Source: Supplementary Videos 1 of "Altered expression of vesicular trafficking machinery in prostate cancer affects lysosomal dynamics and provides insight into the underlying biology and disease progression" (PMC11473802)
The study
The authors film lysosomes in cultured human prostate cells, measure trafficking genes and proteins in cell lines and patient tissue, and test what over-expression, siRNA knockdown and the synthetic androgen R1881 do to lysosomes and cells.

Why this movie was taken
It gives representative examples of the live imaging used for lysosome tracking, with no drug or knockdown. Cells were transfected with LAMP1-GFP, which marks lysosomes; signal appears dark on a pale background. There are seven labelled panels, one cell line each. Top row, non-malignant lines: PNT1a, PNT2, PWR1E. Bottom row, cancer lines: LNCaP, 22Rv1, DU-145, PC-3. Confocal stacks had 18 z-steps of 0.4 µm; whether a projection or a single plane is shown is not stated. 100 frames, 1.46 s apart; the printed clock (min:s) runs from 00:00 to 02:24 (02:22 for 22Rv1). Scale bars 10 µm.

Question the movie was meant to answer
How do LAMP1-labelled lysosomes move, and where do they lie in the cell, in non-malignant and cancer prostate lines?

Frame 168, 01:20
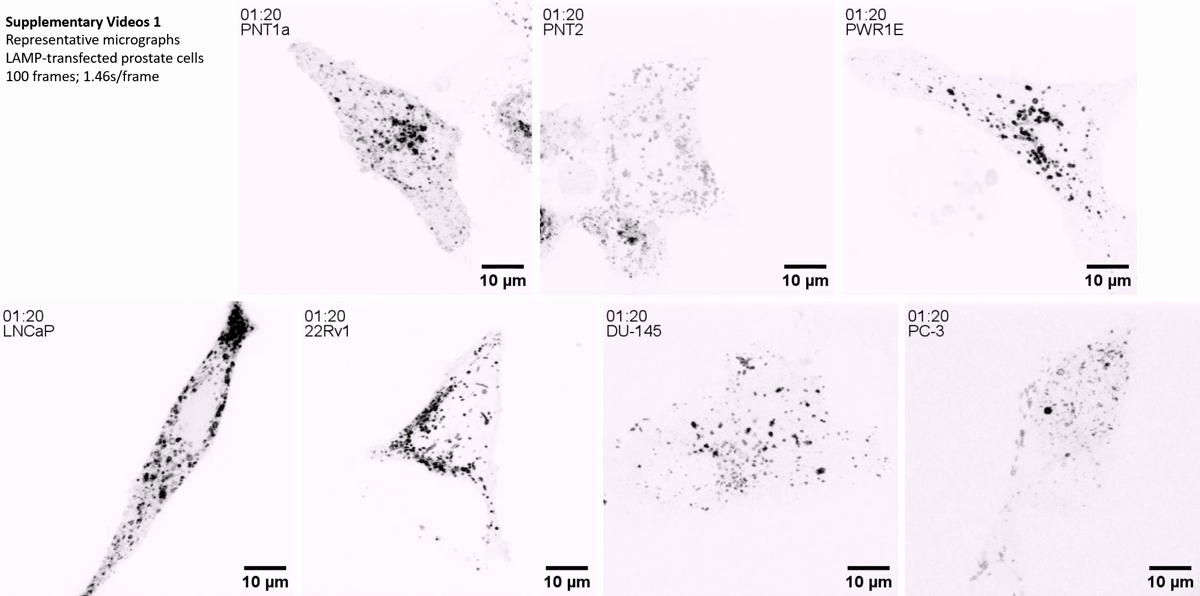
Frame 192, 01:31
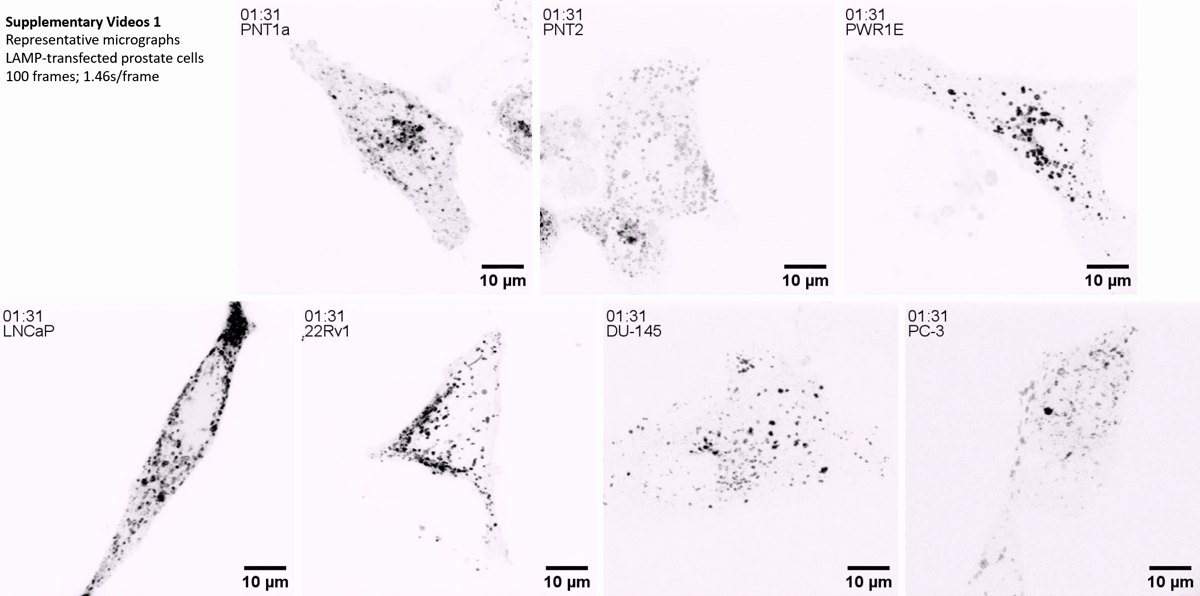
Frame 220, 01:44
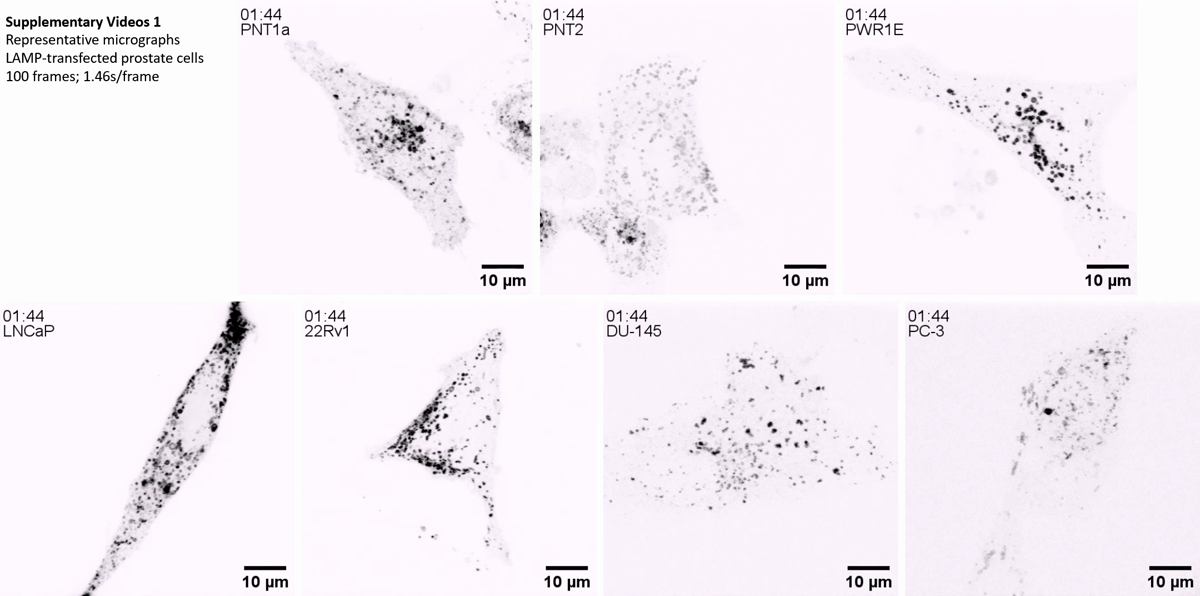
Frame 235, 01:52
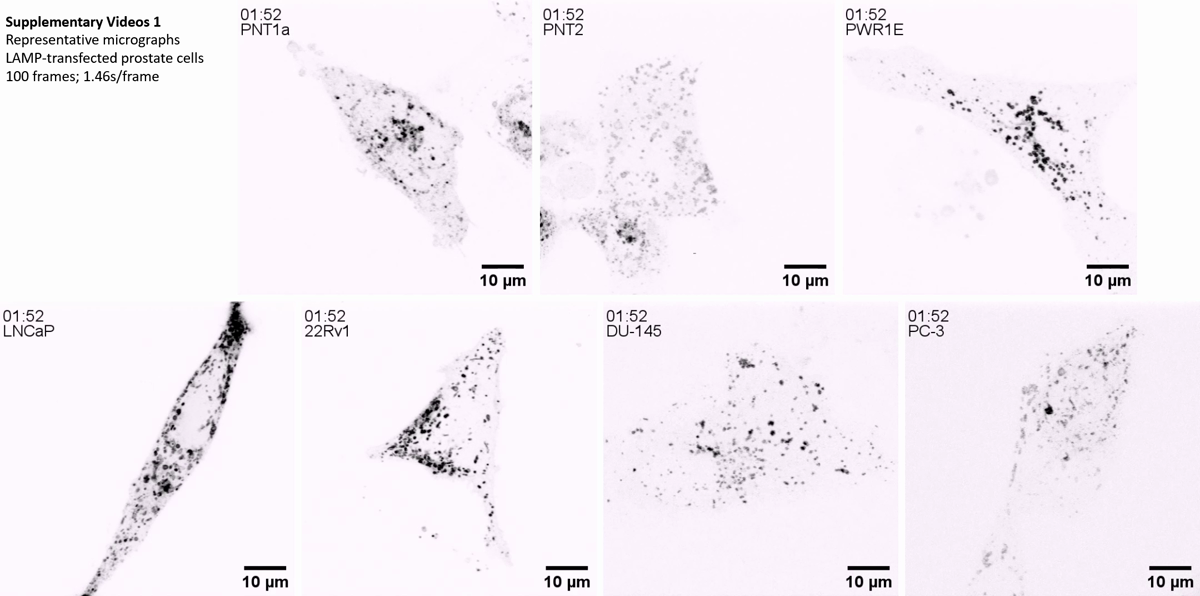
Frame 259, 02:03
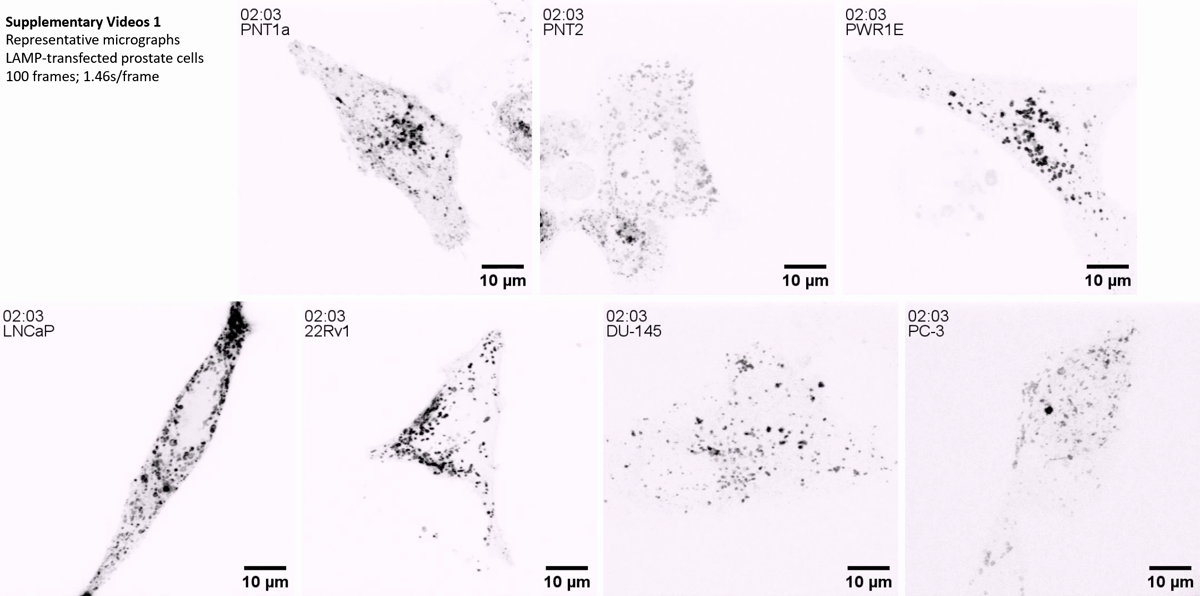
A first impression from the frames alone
A detached-looking LAMP1 thread travels out along one margin, turns, and returns as one piece. Seen: from about 01:28 to 02:01 a thin curved LAMP1-GFP thread, 3-5 µm long, moves towards the narrow end, bends sharply at about 01:46, lies across its former path, then returns to the packed lysosomes. No parent body is resolved while it is away. Known: lysosomal tubules in other cells extend and retract on microtubules, and damaged lysosomes can emit tubules that travel. Inference: this is a motile tubular lysosome or tubular carrier that reverses as a unit, in a cell given no drug. A shuttle that goes back unused would differ from simple tubule budding and fission. A moving surface ruffle is the main rival, because a faint haze borders this margin.

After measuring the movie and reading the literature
Lysosomal threads roam a cancer cell's arm
In one undrugged 22Rv1 prostate cancer cell, a thin thread carrying the lysosome marker LAMP1 seems to go out and back along one arm, but the movie cannot show that a single detached thread made the whole trip, because other threads and bright lysosomal spots meet it where it seems to turn.

Lysosomes are often pictured as dots, but their membrane can be drawn into tubules. The first reader saw a thread leave the packed lysosomes of a 22Rv1 cell, turn near the narrow end and come back as one detached piece. This is one apparent trip in one cell. No tubulin, lumenal tracer, membrane dye, raw stack or knockdown is available, so what the thread is, what moves it and whether it is free are untested.

The thread itself is real. I traced it in 24 of 25 distinct images between file frames 183 and 256; it is 2.3-5.0 µm long, blur-limited in width and well above background. It rests by the cluster, next appears about 4 µm further out after one 1.46 s interval, parks near the tip for about 9 s, lies across its former line, then runs back along the margin and is lost in the cluster. It crosses the interior, so a surface ruffle is unlikely.

That it is one detached piece is not established, and the tests I could run lean against it. Of 23 links between traces, 19 overlap by half or more, but the ends were hand-picked and four links are weak, including the first jump outward, the turn and the final return. A bright spot lies near at least one end in 19 of 24 traces, against 13.7 for random placement (p = 0.013, optimistic because images are not independent); in five images no end has one. Just before the turn a second thread lies close by, and at frame 223 the figure has three arms reaching two bright spots. At frames 235-238 the thread lengthens and dims by about a quarter while neighbouring spots keep their brightness; its integrated signal then drops as a short separate piece appears. Stretching and loss of a piece, or a change of thread, would explain this. A similar thread held the parking spot at frame 180 and was gone one image later, and others occur in this cell. One brief thread was also seen in LNCaP.

The best account is ordinary motile LAMP1-positive tubules that meet lysosomes; a biosynthetic carrier remains possible.

The source paper tracks spots. I found no tubules in the text, figures and supplement text read, and its other movie has no time axis. The nearest paper opened shows dynamic LAMP1 tubules projecting from lysosomes in COS-7 cells; others show extension, retraction, splitting and travel. What is left as new is the cell line and a possible, unproven, single return.

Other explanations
1) Two or more threads joined by eye (about 50%; lies inside the main class). For: second thread at u70-71, Y figure at u73, weak links at u62→63, u64→65, u73→74 and u83→84, thread-only dimming at u77→78, u59 thread vanishing in one image. Against: 19 of 23 links overlap by half or more, and shape changes gradually over u71-u73.
2) Tubule attached to, or fusing and breaking with, lysosomes rather than a free carrier (about 55%; compatible with 1). For: 19 of 24 traces have a bright punctum near an end, 13.7 expected. Against: five images (u64, 78, 79, 80, 82) have none, the images are not independent, and chance overlap in a crowded projection accounts for most of the count.
3) Plasma-membrane ruffle or edge fold (about 5%). For: haze borders the margin and the return path hugs it. Against: at u65-77 the thread lies inside the arm and crosses it, and is far darker than haze sampled in one patch (about 80 against about 3). No membrane dye, so not excluded.
4) Row or smear of fast vesicles during the stack (about 8%). For: 18 z-steps fill 1.46 s; projection or plane is not stated. Against: shape is kept at u60-62, u69-71 and u74-77.
5) Biosynthetic LAMP carrier rather than lysosomal tubule (about 15%; a variant of the class). For: LAMP1-GFP is over-expressed. Cannot be tested here.

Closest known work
NEAREST: PMC10203878 (opened): in transfected COS-7 cells, long, slender, dynamic tubules project from stationary late endosomes/lysosomes to the periphery; NPC1 and LAMP1 colocalise on them, cathepsin B is inside, microtubules and StARD9 are needed. Same: dynamic LAMP1 threads without a damaging drug. Differs: tubules are described as projecting from a body; passages read do not describe a free thread that returns. Left as new: the cell line, and a possible (unproven) return of one thread.
PMC12459091 (opened): LLOME-damaged lysosomes; JIP4 extends and RILPL1 retracts tubules; a fissioned tubule travels on microtubules. Differs: drug damage, LRRK2 expression, and tubules said to be negative for lysosomal membrane markers, a poor match for a LAMP1-positive thread.
PMC4574298 (opened): fly-muscle tubular lysosomes extend, retract, split, fuse. Differs: a connected network in another tissue.
PMC4637876 (opened): liposome tubules in NIH3T3 cells advance, retreat, break, join at up to several µm/s along microtubules. Differs: induced and liposome-labelled.
PMC11809577 (abstract only): biosynthetic LAMP carriers, a possible identity.

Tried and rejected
Two automatic thread detectors failed. A ridge-skeleton filter found none of the visible threads in the arm during the event yet fired in dim panels. An oriented line filter recovered 15 of 24 traced threads but gave about 63 hits per frame in PNT1a and stopped after that panel. No frequency across cell lines is claimed; panels were compared by eye in six frames each, and my earlier statement that the other panels showed no equally clear thread is withdrawn as too strong: LNCaP has one at u9-10. One larger run returned no output and was replaced by a check. Bleaching and global focus change were rejected as causes of the u77-78 dimming. Repeated frames are display padding. Zero displacement at u61-62 comes from identical hand-picked ends, not measured rest.

